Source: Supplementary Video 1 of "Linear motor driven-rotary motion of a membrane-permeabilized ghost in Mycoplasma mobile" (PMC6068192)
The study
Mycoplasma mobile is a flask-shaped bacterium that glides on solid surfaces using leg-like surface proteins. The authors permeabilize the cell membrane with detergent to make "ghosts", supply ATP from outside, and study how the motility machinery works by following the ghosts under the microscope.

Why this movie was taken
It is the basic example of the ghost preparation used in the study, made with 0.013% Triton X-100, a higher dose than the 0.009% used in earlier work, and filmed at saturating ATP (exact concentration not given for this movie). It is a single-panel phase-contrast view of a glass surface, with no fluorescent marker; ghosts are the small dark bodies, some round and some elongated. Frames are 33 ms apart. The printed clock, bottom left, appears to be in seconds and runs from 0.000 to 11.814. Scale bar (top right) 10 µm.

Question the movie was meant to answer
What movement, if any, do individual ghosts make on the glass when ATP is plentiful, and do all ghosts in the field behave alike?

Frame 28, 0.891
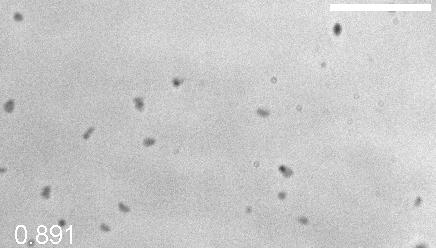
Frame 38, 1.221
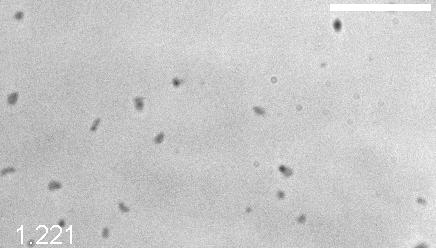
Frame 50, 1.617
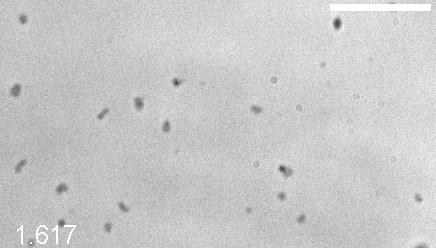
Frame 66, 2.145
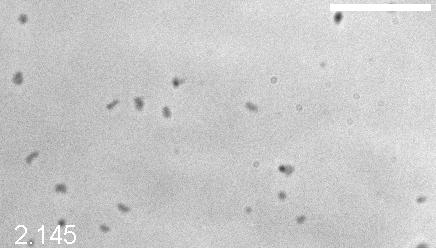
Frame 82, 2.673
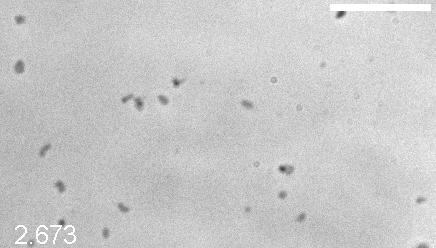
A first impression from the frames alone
A bent gliding ghost seems to keep its concave side to the right of its heading while its path turns left. Close-ups show a bent body as the ghost turns through about 180° anticlockwise. It looks concave below when heading across the field, bowed like an opening bracket when climbing, and concave above when heading back. In the ghost's own frame this is one constant bend, concave to the right of travel, opposite to the side it steers toward. Inference: a stiff, asymmetric internal or membrane structure survived the detergent and may bias which legs reach the glass. If the body simply followed its track, it should bend the other way. The notes mention a bent body but not this relation. The shape is near the resolution limit.

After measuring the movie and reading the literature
Bent bacterial ghost turns opposite to its bend
One detergent-emptied gliding bacterium kept the same sideways bend for about 6.5 seconds while its path curved toward the outer side of that bend, and a second bent one in another movie did the same, but across 11 tracks in the first movie bend did not predict turning.

Two limits first. No strongly bent ghost with the opposite bend exists in these movies, so bend and steering cannot be formally separated, and phase contrast cannot show what holds the bend.

A slender Mycoplasma mobile ghost enters from the left edge, climbs, turns anticlockwise and leaves by the same edge. I tracked it and rotated each image into its body frame. The first reader saw correctly: the body is concave to the right of its heading in 197 of 197 frames (bend -0.47 per um) while the path turns left by 146 deg. The arch is the same in every time bin, so optics fixed to the camera cannot make it. Simulated rods confirm that the sign is measurable at this blur, although the size is understated about 2.5-fold.

The arrangement recurs in 1 of 3 other movies. In Video 3 a longer bent glider, probably one individual in four segments, is concave right and turns left in 4 of 4. Its bend varies, so the sign persists but the body is not rigid.

Does the bend steer? Probably not, but the evidence is thin. The target's 8.5-9.3 deg/um matches the leftward change of about 8.5 deg/um quoted for M. mobile in PMC8262943. Of six main-movie tracks that clearly turn, five go left and one right. Three near-straight tracks turn left, and three of four moderately bent ones hardly turn. Bend and turn have opposite signs in 6 of 11 tracks, which is chance (rho 0.11, p 0.75).

Against this reading: those 11 tracks are about nine individuals; some are too stubby for a good bend measure; two near-straight tracks hardly turn and one turns right; and the Video 3 ghost turns two to four times faster than the quoted mean. Within the target, bend and turning correlate at -0.49, though not beyond a shift test (p 0.15). Mean bend is negative in 9 of 11 tracks, mostly weakly, so a shared handedness of shape and turning remains open.

A bent body must follow its own curve only if it moves like a train on rails. Here the axis is crabbed 14 deg left, and the part moving along its own tangent lies ahead of the centroid, as expected if a front-half machine drags a bent tail. This is inference from geometry.

The source paper reports gliding speed and in-place rotation, not bend or gliding handedness (text, Figs 1-4, Fig S2). Leftward gliding is known. The bend opposed to it, in two ghosts, I did not find in print, but Morio et al. 2016 was closed to me.

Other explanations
(1) The bend biases the legs and causes the left turn: about 18%. For: 2 of 2 strongly bent gliders turn left with concave-right bodies; the target's axis is crabbed 14 deg left; r = -0.49 within the run. Against: shift p = 0.15; near-straight tracks turn left; 3 of 4 moderately bent tracks hardly turn; in Video 3 the later segments have half the bend but equal or faster turning (n = 4 segments, rho 0.6, p 0.4). Crab is not special to bent bodies: 7 of 11 tracks point left of travel, by 1-14 deg, and 4 of 11 do not. (2) One handed asymmetry of the machinery sets both the left turn and a concave-right body: about 17%. For: 9 of 11 main tracks have negative mean bend, though most are weak; PMC8262943 reports particles moving right and chains tilted 4.6 deg. Against: weak values can come from asymmetric outlines; tracks 33 (+0.15) and 6 (+0.01) are positive; small and stubby Video 3 ghosts give positive fits (0.2-0.9), although the smallest is triangular and its axis is unreliable. (3) Drag or a substrate contact bends the tail: about 4%. Against: the bend persists when the path runs nearly straight (frames 52-75, 208-236). (4) Imaging or fit artefact: under 1%.

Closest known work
Nearest opened: PMC8262943 (passages): quotes a leftward change of about 8.5 deg/um in M. mobile from Morio et al. 2016 and relates it to rightward particle movement or a 4.6 deg chain tilt. Same: leftward turn and its size. Differs: no body bend in the passages read. Left as new: only a bend whose concave side is opposite the turn, in two ghosts. Morio et al. 2016, PMC4751794: tried, not in the open collection, unread; it may treat bent cells. PMC6935860 (opened, passages): elongated cells and detached gliding heads, no bend-turn relation seen. PMC4937208 (opened, passages): directed leg binding, no turning or bend. PMC4833410 (opened, passages): cites Burgos et al. 2008, MG_217 deletion in M. genitalium modifies gliding by altering terminal organelle curvature; known to me by title only; other species, organelle rather than body bend. PMC12956854 (search opening only): gliding cyanobacterial filaments adopt a curved shape and turn right.

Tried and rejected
Lab-fixed optical shape: rejected, sign holds through about 150 deg of rotation. Fit bias: straight synthetic rods read 0.01. Bend predicting turn across tracks: opposite signs 6 of 11, rho 0.11, p 0.75. Bend driving turn within the run: nominal p 0.02 became 0.15 under circular shifts. Left out: track 20 (nearly stationary part of the time, turn per um unstable, -156 to +52 with smoothing), track 28 (speed 0.8 um/s over 51 frames), merged tracks 21, 22, 26. Video 4 tracks of rotating or pivoting ghosts and merged tracks in Video 3 not used. The positive fit of the small Video 3 ghost not used as a counter-example because its averaged outline is triangular. Not run: opposite-bend ghosts (none strongly bent), live cells, electron microscopy.

